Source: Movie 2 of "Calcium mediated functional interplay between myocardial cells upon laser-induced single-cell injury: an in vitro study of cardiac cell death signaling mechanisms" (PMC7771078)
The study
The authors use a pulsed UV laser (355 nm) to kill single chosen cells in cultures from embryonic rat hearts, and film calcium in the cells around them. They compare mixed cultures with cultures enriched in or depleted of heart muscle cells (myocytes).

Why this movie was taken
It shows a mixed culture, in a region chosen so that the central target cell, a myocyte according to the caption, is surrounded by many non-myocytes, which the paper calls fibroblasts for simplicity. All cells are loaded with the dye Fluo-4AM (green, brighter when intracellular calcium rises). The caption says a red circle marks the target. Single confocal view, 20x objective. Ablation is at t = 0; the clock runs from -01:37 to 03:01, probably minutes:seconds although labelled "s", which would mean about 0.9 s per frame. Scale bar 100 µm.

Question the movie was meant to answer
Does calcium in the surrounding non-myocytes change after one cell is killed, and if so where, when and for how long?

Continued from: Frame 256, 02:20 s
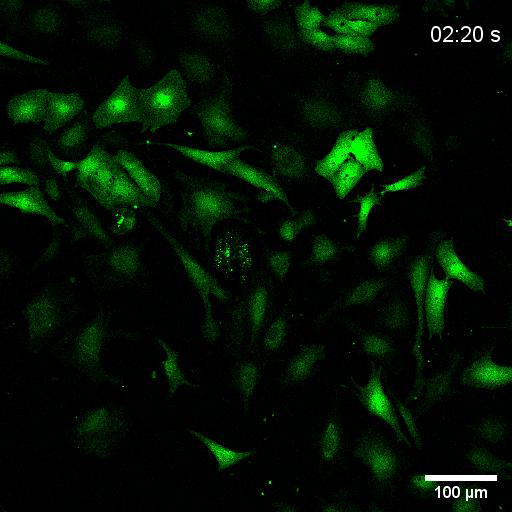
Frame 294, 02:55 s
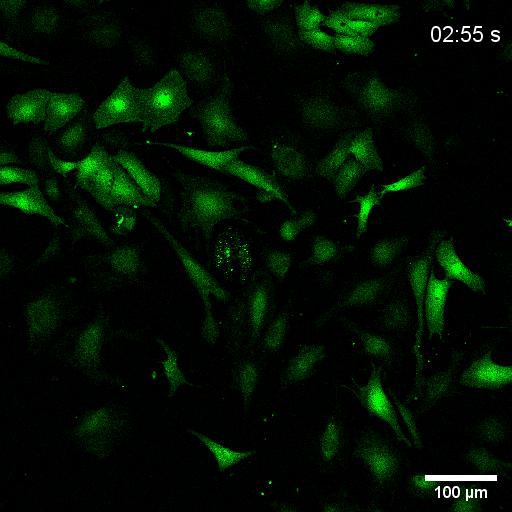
The compact upper-right group clears its calcium and returns to rest, but too slowly for one ordinary myocyte beat. All its cells stay very bright for about 11 s, sagging only slightly, then fall together between 02:30 and 02:33 and are dim from about 02:38. They therefore start and stop as a unit, as electrically coupled cells would. The probable second myocyte has shown the same shape, with plateaus of about 8-14 s that end abruptly, so the long duration does not argue against myocytes. A prolonged depolarisation, or a fast run of beats merged by the sampling, would fit both; sustained release in coupled non-myocytes remains possible. Neighbours, including the stellate cell just below, never join.

That probable second myocyte fires again at about 02:45-02:48, after a pause of nearly 50 s, its longest in the movie, so it survives and can still cycle.

The flat cell about 210 µm to the right of the remnant keeps dimming until about 02:35, so its transient lasted a little over 70 s in all, and it ends below its resting level. Other non-myocytes are steady, consistent with a completed wound response and continuing local activity. The target remains a granular shell.

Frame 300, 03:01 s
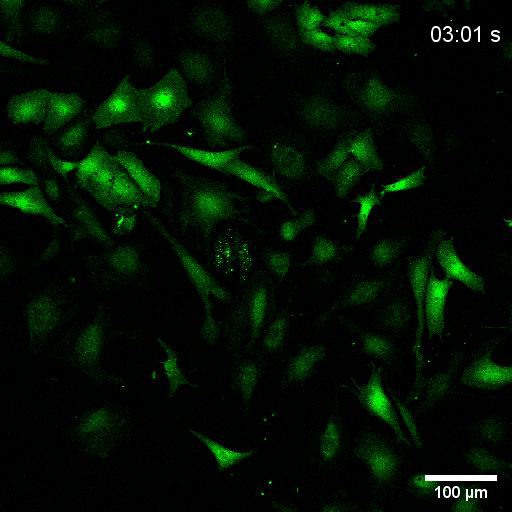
The non-myocyte layer stays quiet over these last 6 s, with no new calcium front and no lasting rise in any cell that responded to the wound. The compact upper-right group also stays dim, so its transient does not repeat here. Brightness shifts in cells toward the lower right are no larger than frame-to-frame flicker. The target is still a granular shell without cytosolic Fluo-4, consistent with a membrane that never resealed.

Across the movie, killing one myocyte raised calcium in non-myocytes out to nearly 400 µm within about 16 s, with later rises only inside that distance or too isolated to assign. Most cells lost half of their rise within 10-45 s, and nearly all were at rest by two minutes; many ended dimmer than they began, while unresponsive cells did not. Spread across apparent gaps, slowing with distance, favours a diffusing signal, probably ATP acting through IP3, but without receptor or gap-junction block this movie cannot prove it, and the first neighbours could also be reached through junctions. Uneven delays, weak responses in dense bright cells, and the silent small cell near the wound suggest that sensitivity varies from cell to cell. Later isolated transients are probably spontaneous, since similar ones preceded the injury.

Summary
In this mixed heart culture, the central cell cycled its calcium before injury, consistent with a beating myocyte, while the non-myocytes showed slow, unsynchronised activity. At 00:00 the laser ruptured the myocyte. It lost most cytosolic dye by about 00:03 and left a granular shell. Adjacent non-myocytes brightened in that same frame. Responses then reached about 115 µm at 00:01, 195 µm by 00:04, 240 µm by 00:05, 300 µm by 00:09 and nearly 400 µm by 00:16, and went no farther. In many cells calcium rose first near the centre or wound-facing side and then filled the processes, as expected for regenerative store release. The simplest explanation is that spilled ATP diffused through the medium and triggered IP3 signalling, though neither molecule was measured. In endothelium, single-cell laser injury gives such a wave: ATP and IP3 carry it beyond the first ring, while the first ring needs carbenoxolone-sensitive coupling (PMC13738708, preprint). Junctions could therefore also reach the nearest cells here. From about 00:30 recovery dominated, probably through SERCA and plasma-membrane pumps. Most cells were near rest by 01:20 and the slowest by about 02:00. Later isolated transients, including a synchronous cell group at 02:20, resembled neither the wound wave nor its recovery and were probably spontaneous. A probable second myocyte about 430 µm away kept firing, with irregular pauses before and after the injury.

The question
Yes. This movie clearly shows that calcium rises in surrounding non-myocytes after one cell is killed, and where, when and for how long. Frames 00:00–00:03 show the inner ring, 00:05–00:12 the middle rings, and 00:13–00:23 the outer limit near 400 µm. Frames 00:30–01:56 show recovery: the width at half height is about 7–50 s, typically 20 s, and the slowest cell takes nearly two minutes to settle. The brightest responses exceed the display range, so their true peaks and early decline are hidden. Not every cell responds. Pre-injury frames show spontaneous rises but no outward front, which ties the wave to ablation. The limits are one target, no laser-only control, cell types judged by shape, and uncalibrated Fluo-4. The messenger remains untested. The companion movie of a myocyte-depleted culture shows a similar wave after a non-myocyte is killed, so the victim need not be a myocyte.

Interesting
1. Silent or weak cells lie among strong responders. The small cell 90 µm away, the compact group that later fires together, the stellate cells beside it, and two cells about 185 and 290 µm below show no clear response. Elongated cells above the target and the dense upper-left patch gain only about 15–25%, briefly. Many are compact and bright at rest, so they may be another cell type or lack suitable receptors. The difference is clear, its cause uncertain. Test: apply ATP uniformly, then stain for myocyte and fibroblast markers and P2Y receptors.

2. Distance squared divided by time stays near 10,000–13,000 µm²/s from 3 to 16 s. This looks diffusion-like but is fast for a small molecule at threshold, suggesting a large excess over threshold, fluid movement or re-release. In the myocyte-depleted movie the same measure is only about 3,000 µm²/s, so the dying myocyte may release more signal or the cultures may differ. Moderately sure, with one movie each. Test: apyrase, P2 blockers, directed flow, an ATP sensor, and myocyte and non-myocyte targets in the same dish.

3. Many responders end below their own starting level (median about 13% lower, in 21 of 30 cells more than 10% lower), while unresponsive cells mostly end slightly brighter. Bleaching should affect both, so pumps or refilling stores may hold calcium low after the response, or responders may lose dye. The difference is clear, its cause low confidence. Test: a ratiometric dye, SERCA and plasma-membrane pump blockers, and a longer recording.

